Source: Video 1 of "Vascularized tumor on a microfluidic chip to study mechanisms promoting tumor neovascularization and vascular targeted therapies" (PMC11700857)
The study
The authors co-culture human umbilical vein endothelial cells with spheroids of patient-derived metastatic renal cell carcinoma (JHRCC62A) in a collagen matrix on a microfluidic chip, to study how vessels form near a tumor and respond to therapy.

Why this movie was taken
To mimic blood flow and test the vessels, 10 µm fluorescent beads, roughly the size of blood or immune cells, were injected into the lower channel of a chip at culture day 15. Single panel, spinning disc confocal: white light (grey) shows the spheroid and chip, red is RFP in the endothelial cells, green is the beads. The two horizontal bands are the parallel channels (made about 100 µm wide) seeded with endothelial cells; the large dark rounded mass is the spheroid. Scale bar 100 µm. The frame interval and the bead flow rate are not stated for this movie, nor is whether the endothelial cells are wild type or PSMA-overexpressing.

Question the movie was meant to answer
Where do the beads go after injection, and how do they move relative to the channels, the endothelial structures and the spheroid?

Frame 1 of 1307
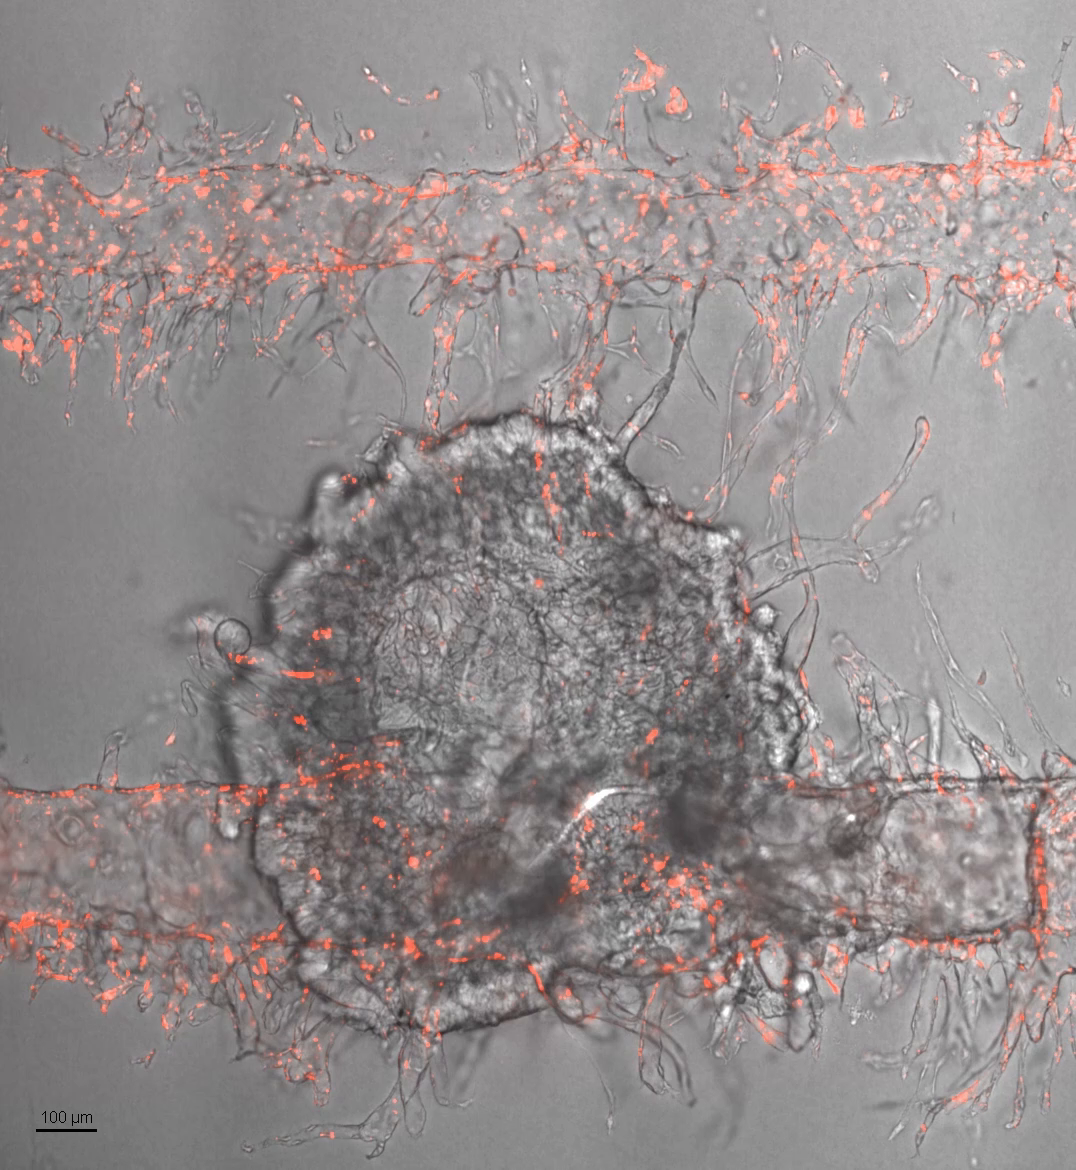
Endothelial cells have lined two parallel channels through the collagen and sprouted from them, giving the renal carcinoma spheroid a candidate blood supply by day 15. In renal carcinomas generally, tumor cells often secrete VEGF, which makes endothelial tip cells invade matrix while stalk cells behind them form a tube; that probably contributes here. Sprouts leave both sides of each channel, so growth is not purely tumor-directed, but several from the upper channel reach the spheroid's edge, and some look double-walled, suggesting lumens. RFP is patchy, and many sprouts clear in transmitted light carry little of it, so it under-reports the endothelium.

The tumor, roughly 0.9 mm across, overlaps the lower channel, whose walls can be traced to either side of it. RFP-positive cells lie within its outline, some in line with those walls, but this view cannot tell cells inside the tumor from cells above or below it. To the right of the tumor, an RFP-positive band crosses the lower channel, possibly an endothelial partition that could hinder flow.

No bead signal is visible yet, so this is the baseline. Cell-sized 10 µm beads will test which spaces are open and connected: whether they pass the tumor, enter sprouts, stall, or leak into collagen.

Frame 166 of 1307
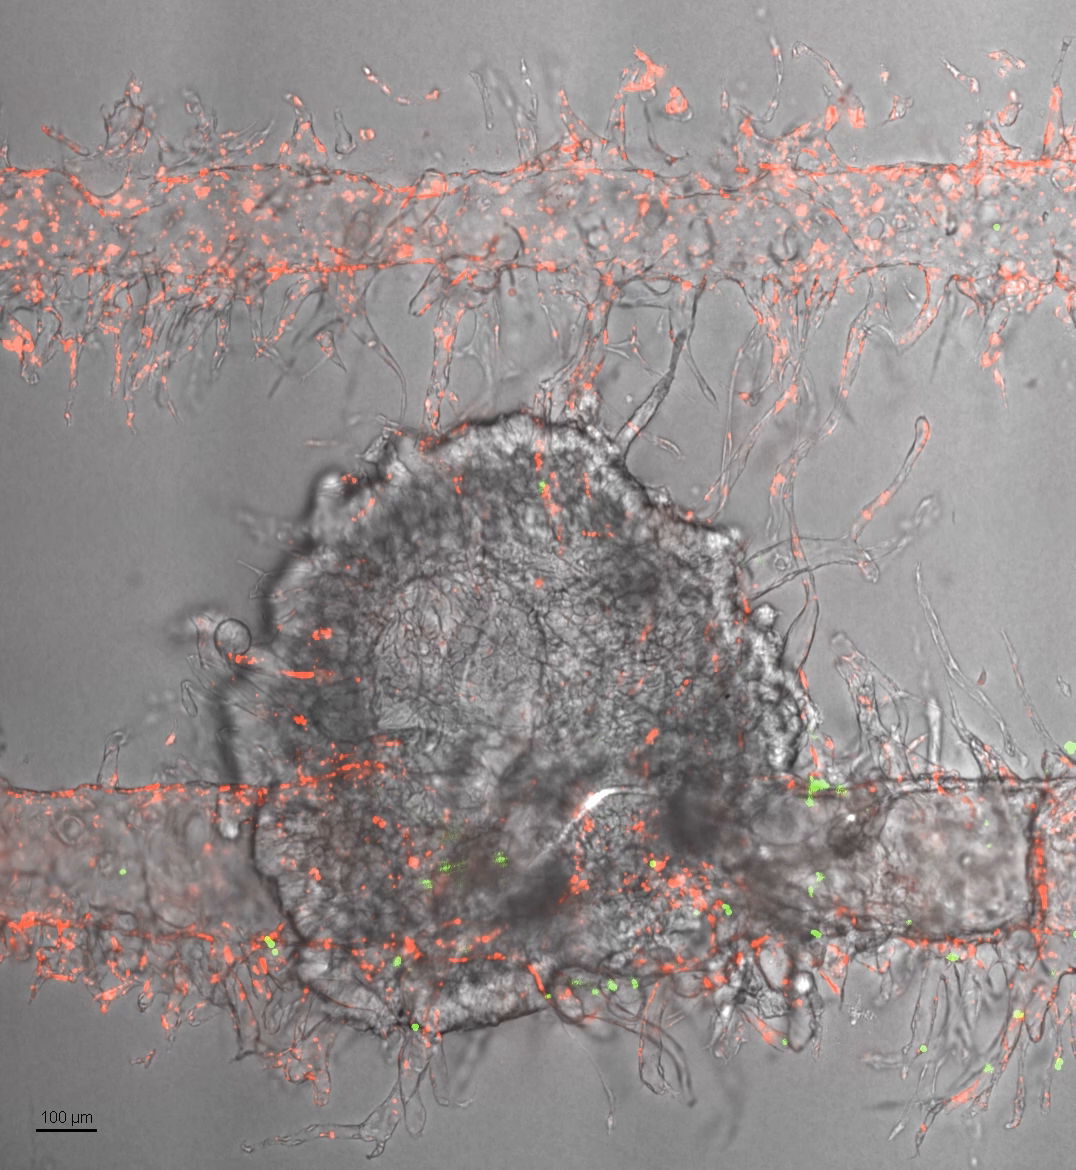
The lower channel is now carrying cell-sized beads along its length, so it stays open despite the tumor overlapping it. Beads appear in the channel on both sides of the spheroid and within its outline, and those in the main lumen change position from frame to frame. A broken streak of bead signal over the tumor forms and then holds its place, so it is probably a trapped, out-of-focus group rather than beads in passage. The RFP-positive band has beads close by on both sides, which weakens my idea that it is a major barrier.

Sprouts behave differently: several beads along the lower sprouts and at the tumor's lower edge hold nearly the same place across many frames. Those sprouts probably have lumens wide enough for a 10 µm bead but end blindly or narrow, so flow dies there. Sticking to endothelium could look the same.

One bead persists beside an RFP-positive strand in the upper tumor, and another moves about 65 µm upward just inside the tumor's right margin, so some route exists beyond the channel walls. One now lies at the right end of the upper channel, route unresolved. The transmitted-light and RFP layers repeat down to their grain, so they are in effect one still picture and cannot report endothelial movement.

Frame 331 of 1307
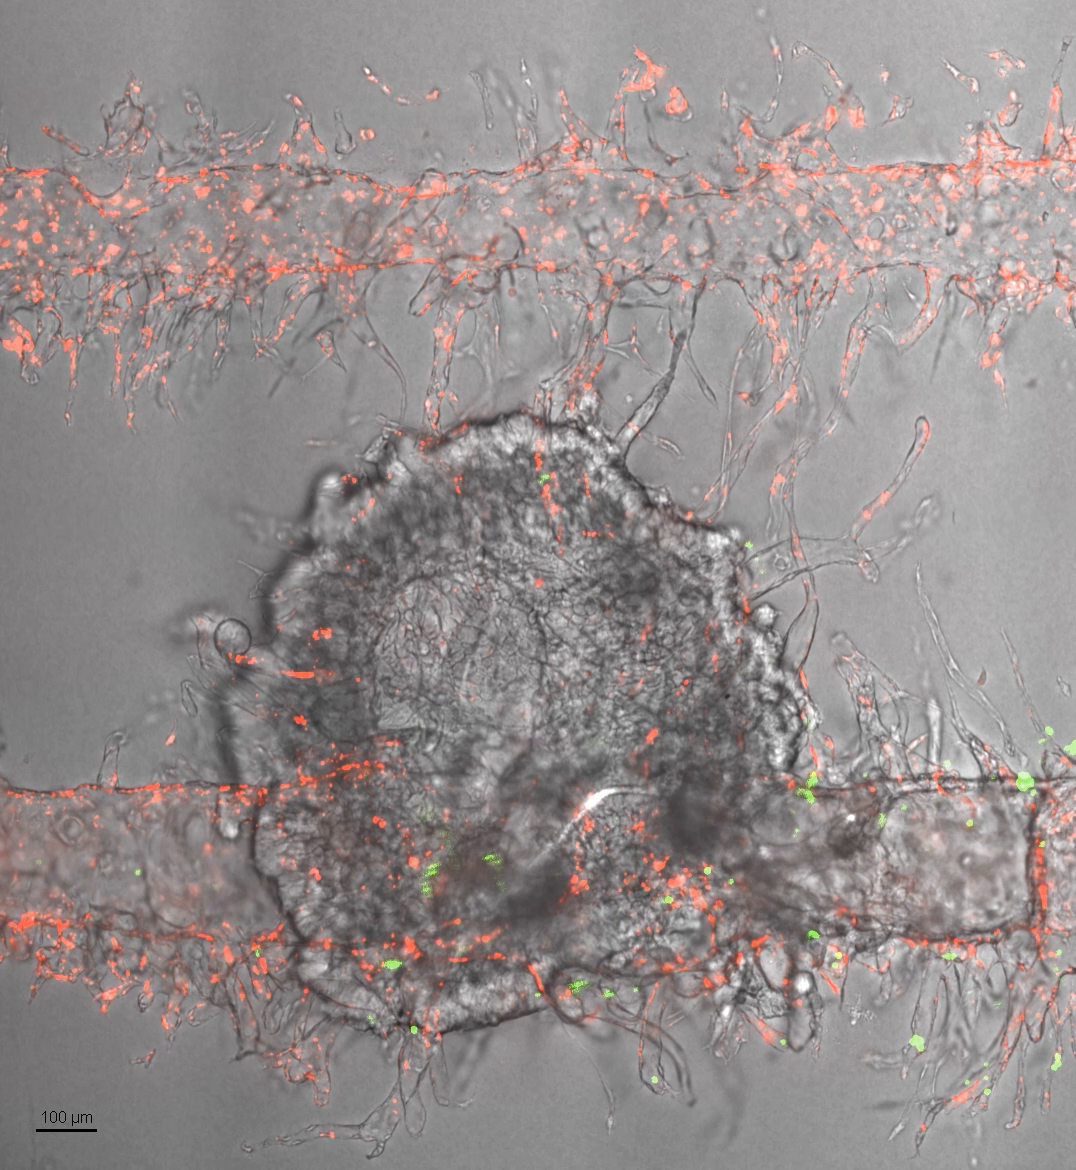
The lower channel's flow wanes and then abruptly returns, sorting beads into those that move and those that are held. Beads run from right of the tumor to left of it, and beyond the tumor their steps fall from about 165 to 95 µm per three frames before flow surges near frame 262. The surge flushes most of the group at the tumor's lower left edge and pushes other trapped groups, which had crept upstream, up to about 30 µm downstream. They are therefore loosely held in pockets that still feel the channel's pressure.

More of the lower sprouts right of the tumor now hold beads, including a clump that arrives midway and then stays, and one bead lies near the end of a looped sprout beneath the tumor. These sprouts probably have lumens continuous with the channel but little through-flow. Clumps also persist where the upper wall meets the tumor, and a new one has formed farther right.

The bead by the RFP-positive strand in the upper tumor vanishes in the slow phase and is visible again afterwards, and the upper right margin gains beads near the sprouts. The bead in the upper channel crossed the whole field leftward within that lumen, having come in at its right end. Entry through a port is therefore more likely than through a sprout in view.

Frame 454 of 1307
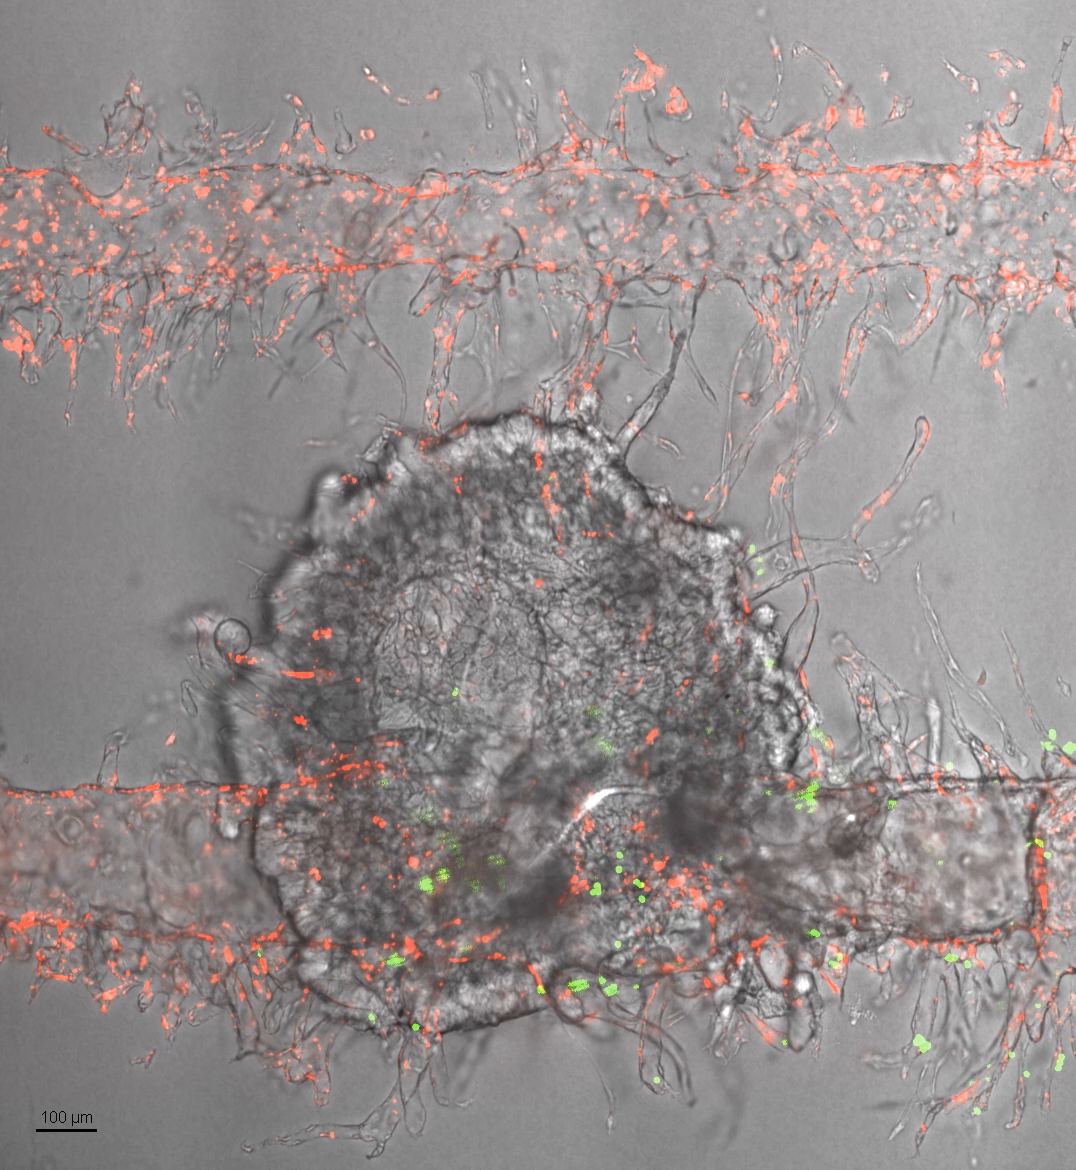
The lower channel now seems to be feeding beads into the tumor region beyond its own walls. Beads accumulate where the upper wall meets the tumor and at several points up the spheroid's right margin, and the small group by the sprouts at its upper right grows. RFP-positive cells line parts of this margin, so a peritumoral vessel is a plausible route, but a gap between tumor and collagen would also conduct beads, and I cannot follow one bead all the way.

Blurred bead signals also appear over the middle of the tumor, well outside the line of the channel, and hold their places. They are out of focus, so they could lie inside the tumor or above or below it; their persistence suggests slow flow or trapping. A sharper bead over the left mid-tumor instead moves about 45 µm toward the lower channel late on, so a space there does conduct beads.

In the main lumen, a loose group of separate beads now overlies the tumor, so delivery continues, while clumps at its lower edge grow. The clump I noted farther right along the upper wall left soon afterward, so it was only briefly held.

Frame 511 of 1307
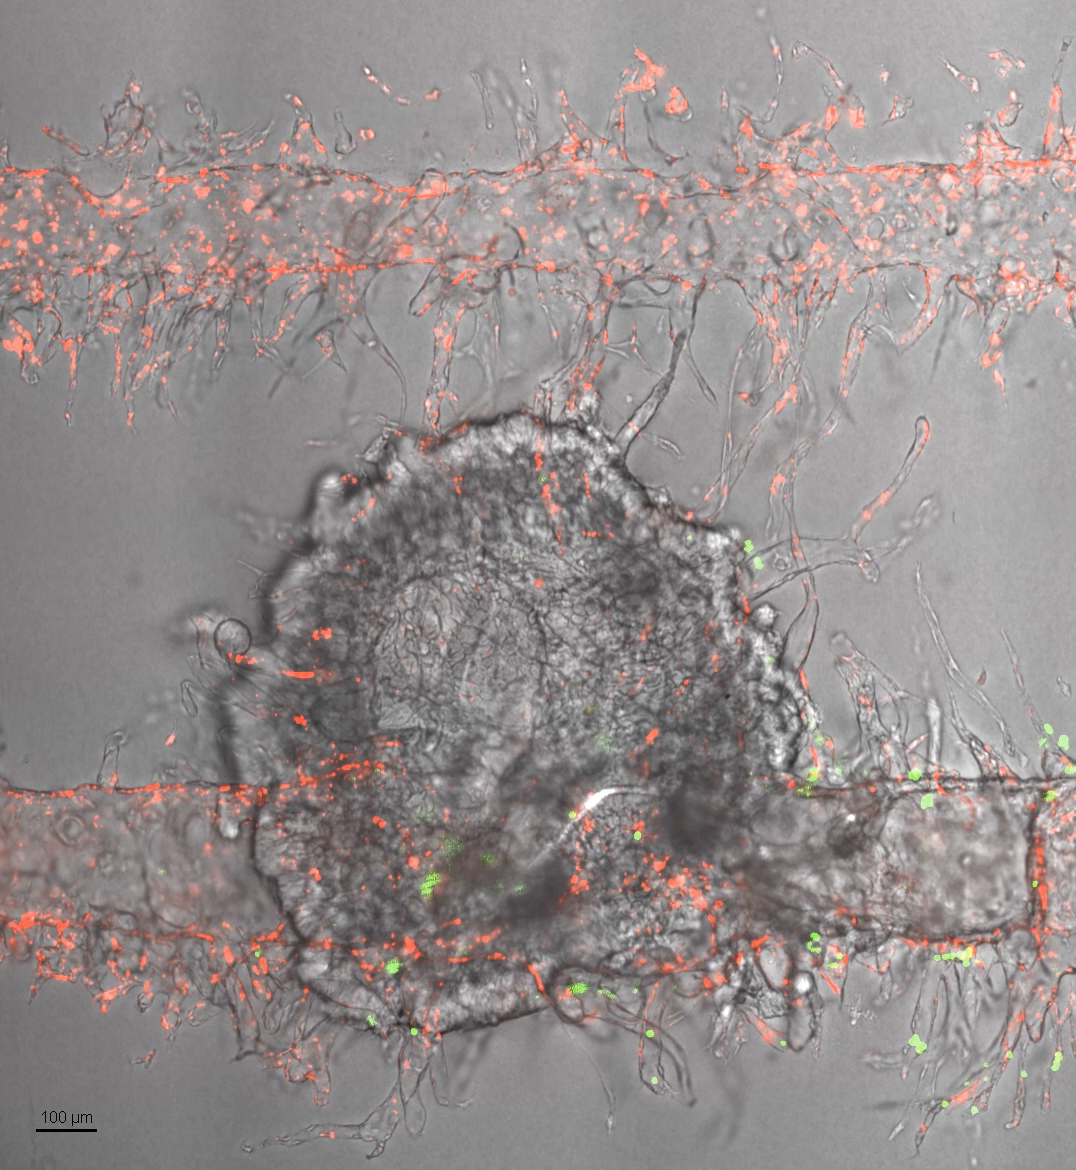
Flow in the lower channel has a visible direction: it runs from the channel segment right of the tumor into the region the tumor overlaps. What looks like one bead clump appears by the upper end of the RFP-positive band, drifts along the upper wall, crosses the tumor's dark right flank and reaches the area over the tumor before I lose it. The earlier loose group also moves on in that direction. The main lumen therefore still passes multi-bead aggregates here. A single bead meanwhile creeps about 80 µm across the upper wall line into the blurred mid-tumor group, so that pocket probably opens to the lumen.

The long-held clump where the upper wall meets the tumor then breaks up late and rather abruptly, leaving a few beads. At about the same time, beads regroup along the lower wall and in some lower sprouts, while other sprout clumps stay put. Near-simultaneous change at separate sites suggests a pressure or flow pulse, not local detachment, and it follows a gradual slowing of the lumen beads. Those beads were probably loosely held in slow flow rather than firmly stuck, so the lower-edge clumps I called growing have now partly shrunk.

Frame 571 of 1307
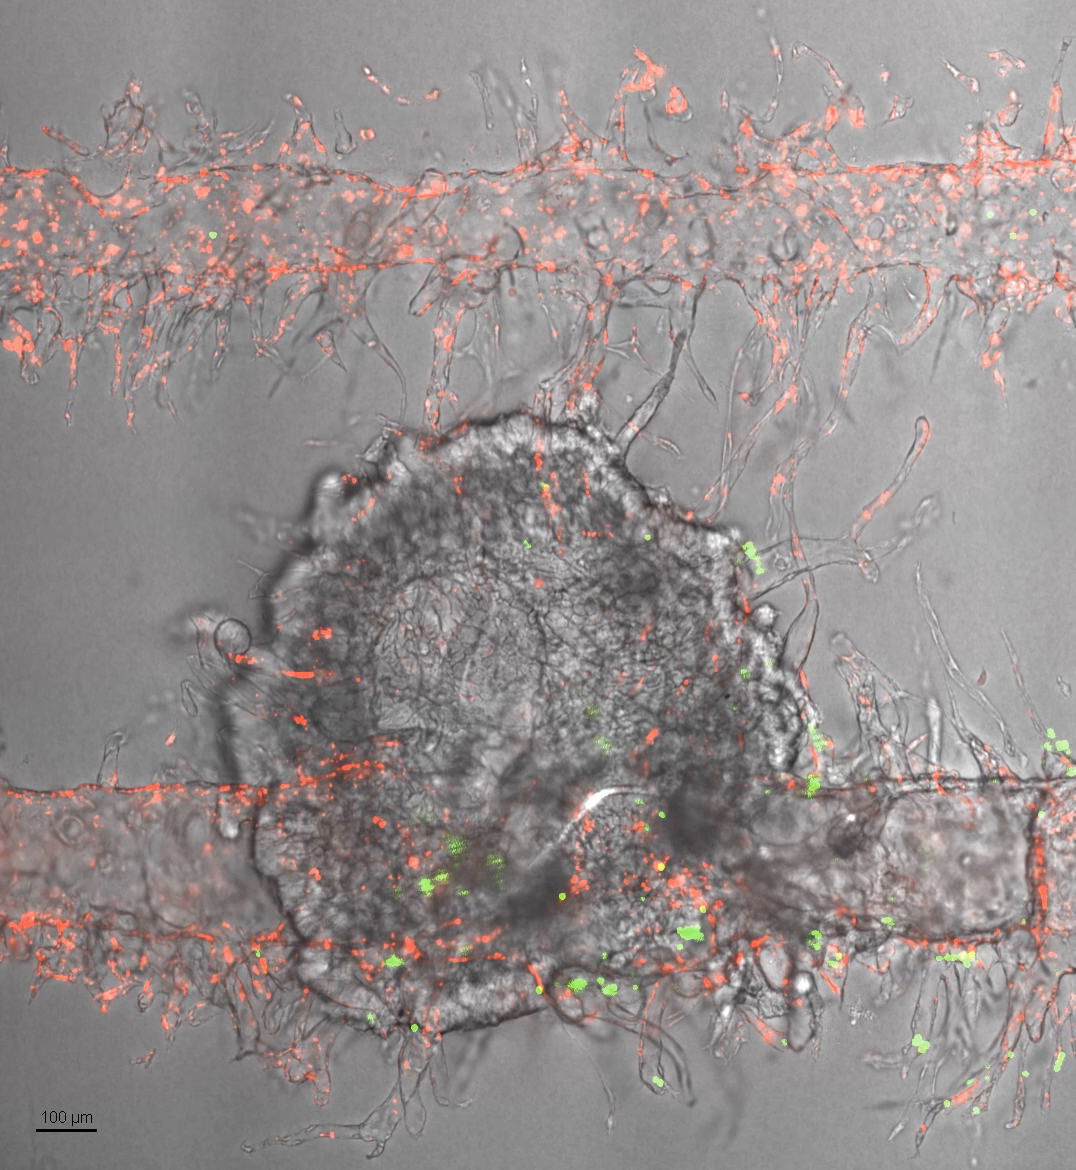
The junction where the upper wall of the lower channel meets the tumor is a recurrent trapping site. After its clump broke up, beads collect there again and extend up the right margin, where the upper right cluster also enlarges and a bead persists partway along. A few faint beads move upward just inside this margin as the cluster grows. This supports a continuous path along the margin, lined by endothelium or simply a gap, that admits beads faster than it clears them.

Through-flow continues in the main lumen: a clump travels about 450 µm from the right-hand segment, past the tumor's flank and along the lower wall, to overlie the tumor, the direction I inferred before. At the lower edge, trapped groups grow again, so the earlier pulse only partly cleared them.

More beads now dot the upper tumor, where one shifts about 60 µm leftward and then stops. Several lie over the upper channel at well-separated places and, if matched correctly, run leftward at roughly 400 µm per three frames. That strengthens the case for exchange between channels, but none is seen crossing a bridging sprout; entry through the channel ends or shared ports fits their steady course along the lumen better.

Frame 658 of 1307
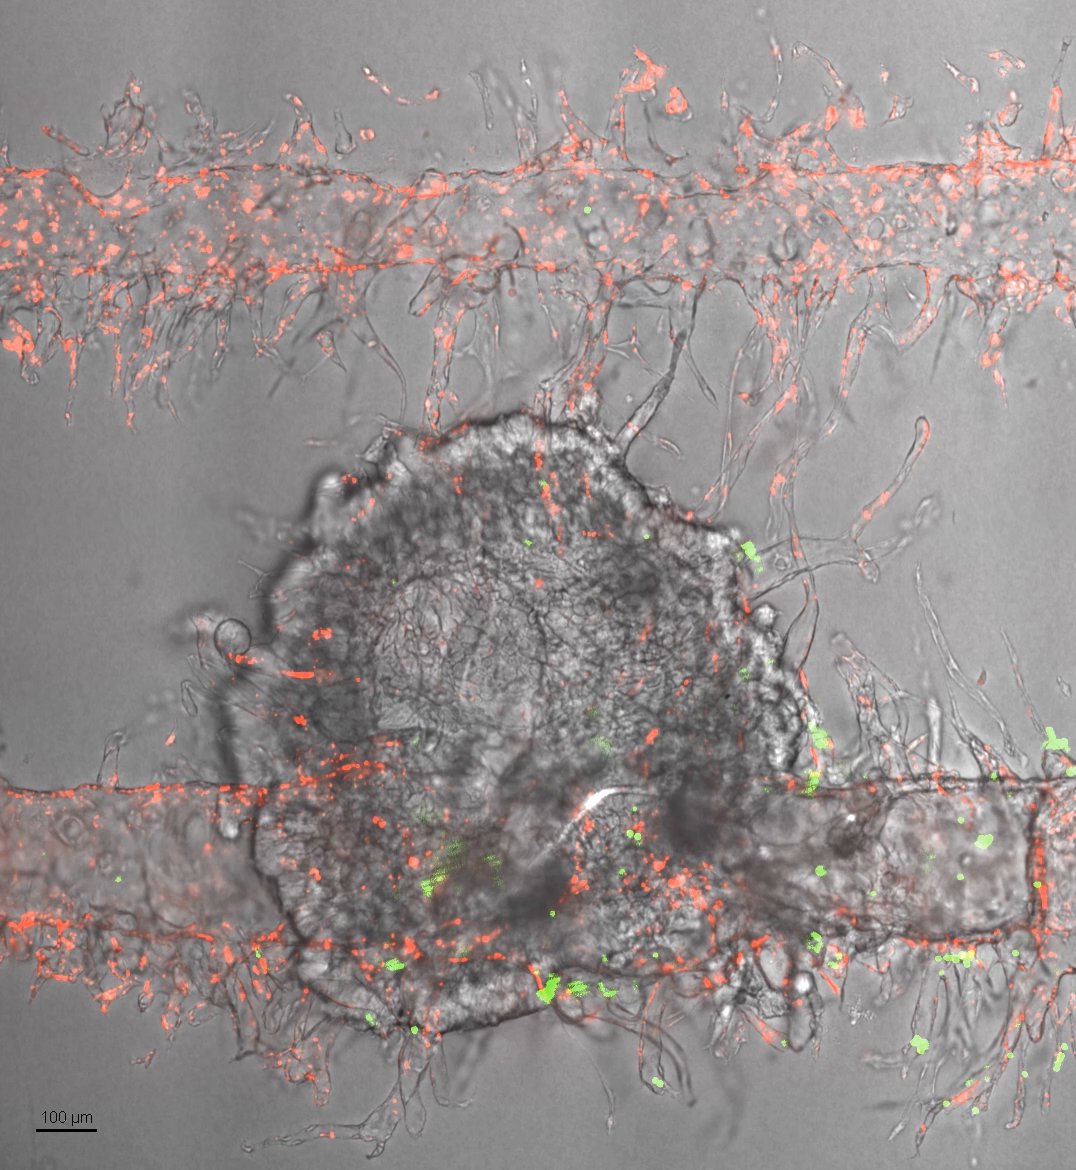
The lower channel delivers clumps in turn, and its lower edge under the tumor catches them. The clump over the tumor at the start drifts along the lower wall and lodges at that edge as flow surges near frame 580. A second crosses about 700 µm from the right-hand segment and lodges in the same collection by the end, when a third lies in the channel right of the tumor. All move in the direction I saw before, so this edge is a pocket fed directly from the lumen, perhaps at sprout mouths. A few single beads lie in the channel left of the tumor, supporting passage beyond it.

The right-margin collections, lower sprout clumps and upper-tumor beads mostly hold their places, as expected of slow-flow pockets or adhesion. The group along the upper wall at the far right now persists too. Over the tumor, grouped beads stay put; their parallel stripes are probably optical, because a stationary blurred group farther right is striped as well.

Beads in the upper channel run leftward but stall and slip back about 80 µm during the surge before moving on. The two channels therefore feel each other's pressure, perhaps through a common port, and no crossing is seen.

